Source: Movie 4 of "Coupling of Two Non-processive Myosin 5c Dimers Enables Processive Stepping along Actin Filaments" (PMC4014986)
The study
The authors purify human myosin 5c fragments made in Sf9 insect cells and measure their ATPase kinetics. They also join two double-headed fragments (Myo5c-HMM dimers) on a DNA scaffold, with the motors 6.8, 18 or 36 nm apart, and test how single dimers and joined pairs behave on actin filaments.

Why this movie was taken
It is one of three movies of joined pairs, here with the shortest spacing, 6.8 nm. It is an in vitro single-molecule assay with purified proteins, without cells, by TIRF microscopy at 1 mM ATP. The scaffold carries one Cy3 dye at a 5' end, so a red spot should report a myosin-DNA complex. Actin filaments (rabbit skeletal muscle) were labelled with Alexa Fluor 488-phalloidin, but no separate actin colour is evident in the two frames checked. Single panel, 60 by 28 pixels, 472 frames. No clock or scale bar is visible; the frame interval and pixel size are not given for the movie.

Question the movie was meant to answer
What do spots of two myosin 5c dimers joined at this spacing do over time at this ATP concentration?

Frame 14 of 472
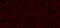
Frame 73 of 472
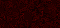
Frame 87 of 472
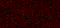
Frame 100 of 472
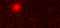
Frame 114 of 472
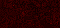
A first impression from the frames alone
Every measurable run goes toward the same end of one line, while two bright complexes on that line stay fixed. Seen: eight visits (4-13, 76-86, 100-113, 149-152, 165-184, 219-231, 244-247, 449-472) shift by about 0.2-0.7 spot width, all in the same direction. The complexes at 373-379 and 437-442 do not move, which rules out slide drift and shows that localization error is small. Established: actin is polar, and random drift on weakly bound heads would not choose one end. Inference: this is ATP-driven walking on one filament or on filaments of the same polarity. A mixed-polarity bundle should have given some reversed runs. Each run is short and none crosses the field, so the 6.8 nm pair appears only weakly processive. The movie has no single-dimer control, so it cannot credit the link.

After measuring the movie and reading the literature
Joined myosin 5c pairs walk one way
In this movie 8 of 12 visits by joined myosin 5c pairs shift a short way along one straight track, all in the same direction, and 4 hardly move; this is the walking the paper reports, and its own figure was made from this movie.

Myosin 5c is a poor solo walker: each head spends most of its cycle loosely bound, so a single two-headed molecule usually falls off actin before it can step twice. The movie asks what happens when two such molecules are tied 6.8 nm apart.

The decisive tests of mechanism cannot be run here: there is no movie without ATP, no actin channel, and no single-dimer control on the same filament.

What is seen is clear. Of 12 fitted visits, 8 move, and all 8 go toward the upper left at 0.17-0.46 px/frame, with little sideways drift. A second count by another method gives the same 8 to 0. Eight of eight has a chance probability of 0.008. Four visits barely move; the two bright ones on the line argue against a drifting slide. One moving visit, 76-86, steps backward before going on.

The best reading is polar, ATP-driven walking. The first reader regretted having no single-dimer control, but the paper's Movie 1 is a partial one. Its streaks are mostly flat, and the few that shift have no common direction: 2 against 5, or 5 against 4, by threshold. In the other joined-pair movies the direction is a majority, not a rule: 4 of 6 moving streaks at 36 nm and 5 of 6 at 18 nm, falling to 2 of 3 in each at a stricter threshold. Those fields are dim and crowded, so opposite streaks may be mixed spots, but they are not explained away. The strict one-way claim therefore holds for this movie only. One filament cannot be told from a same-polarity bundle.

The static visits need no special cause: at the measured pace a working pair would fail to step in so short a visit about 7-19% of the time.

None of this is new. Figure 6A of the source paper contains a kymograph of this very movie, mirrored: eleven visits match in time and place. The text says these pairs move processively, single dimers do not, and shorter spacing shortens runs. Later work repeats that linked Myo5c walks.

One loose end remains. On the figure's scale bars the longest run here is 189 nm, below the reported 497 nm mean, and speed averages 61 nm/s against 78.5. The scale bar implies 5.1 frames/s, while the supplement states 3. One chosen clip cannot separate sampling, selection of longer runs, and a calibration slip. It matters to anyone reusing the numbers, not to the biology.

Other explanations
1. Stage drift, about 1%. For: it gives one direction. Against: static spots at 373-379 and 437-442; no counterpart in a check.

2. Unbiased diffusion on weakly bound heads, about 3%. For: 76-86 goes back before going on. Against: 8 of 8 one way, p = 0.008, six visits individually significant.

3. Flow dragging weakly bound molecules, about 4%. For: it gives one direction, and no movie without ATP excludes it. Against: static spots on the same line, little sideways motion. The flat single-dimer streaks come from another field and test this weakly.

4. Directed movement by single dimers, so the link is not needed, about 7%. For: the purification could leave some scaffolds with one dimer, and 9 of 77 single-dimer tracks shift by more than 1 px. Against: those shifts have no common direction. It is not a same-filament test.

Not separable from the main reading: a same-polarity bundle in place of a single filament. A later paper says Myo5c moves processively as an ensemble or on bundles.

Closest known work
PMC4014986 (source, opened): same movie, same result, same interpretation. Nothing in the main finding is left as new; only the static visits and the short runs in this one clip are undiscussed.

PMC11008601 (opened at passages): states that linked Myo5c-HMM moves processively and that Myo5c does so in an ensemble or on bundles; gliding at 29 nm/s. It differs in studying Myo5c-HMM with tropomyosin, not DNA-joined pairs.

PMC4377546 (opened at passages): myosin V and VI scaffolds on DNA show solely unidirectional movement on actin. Same kind of behaviour, different motors.

PMC5491783 (small teams of myosin Vc on bundles, listed in PMC11008601): could not be opened, so not compared.

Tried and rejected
Drift: rejected by the static spots. Clipping at 255: a capped model gave the same slopes.

2-D track linking in Movies 2 and 3 with a 5 px radius mixed spots. It found 6 of 18 moving in Movie 2, 4 up and 2 down, and 1 of 10 in Movie 3, which went down. This went against a clean repeat, so streaks were recounted on kymographs: still not exclusive. That count is threshold-dependent: at the higher threshold only 2 of 3 moving streaks in each movie share the direction. Lagged correlation in those movies reaches its search limit by lag 3-5, and at lag 5 the Movie 3 interval includes zero.

Run length: if runs were exponential with mean 497 nm, seven complete runs all under 189 nm would have probability 0.0003. This is one chosen clip in a field 2.4 micrometres wide, with conflicting time calibrations and a published histogram starting near 0.25 micrometre. I treat it as a reporting question, not a finding.

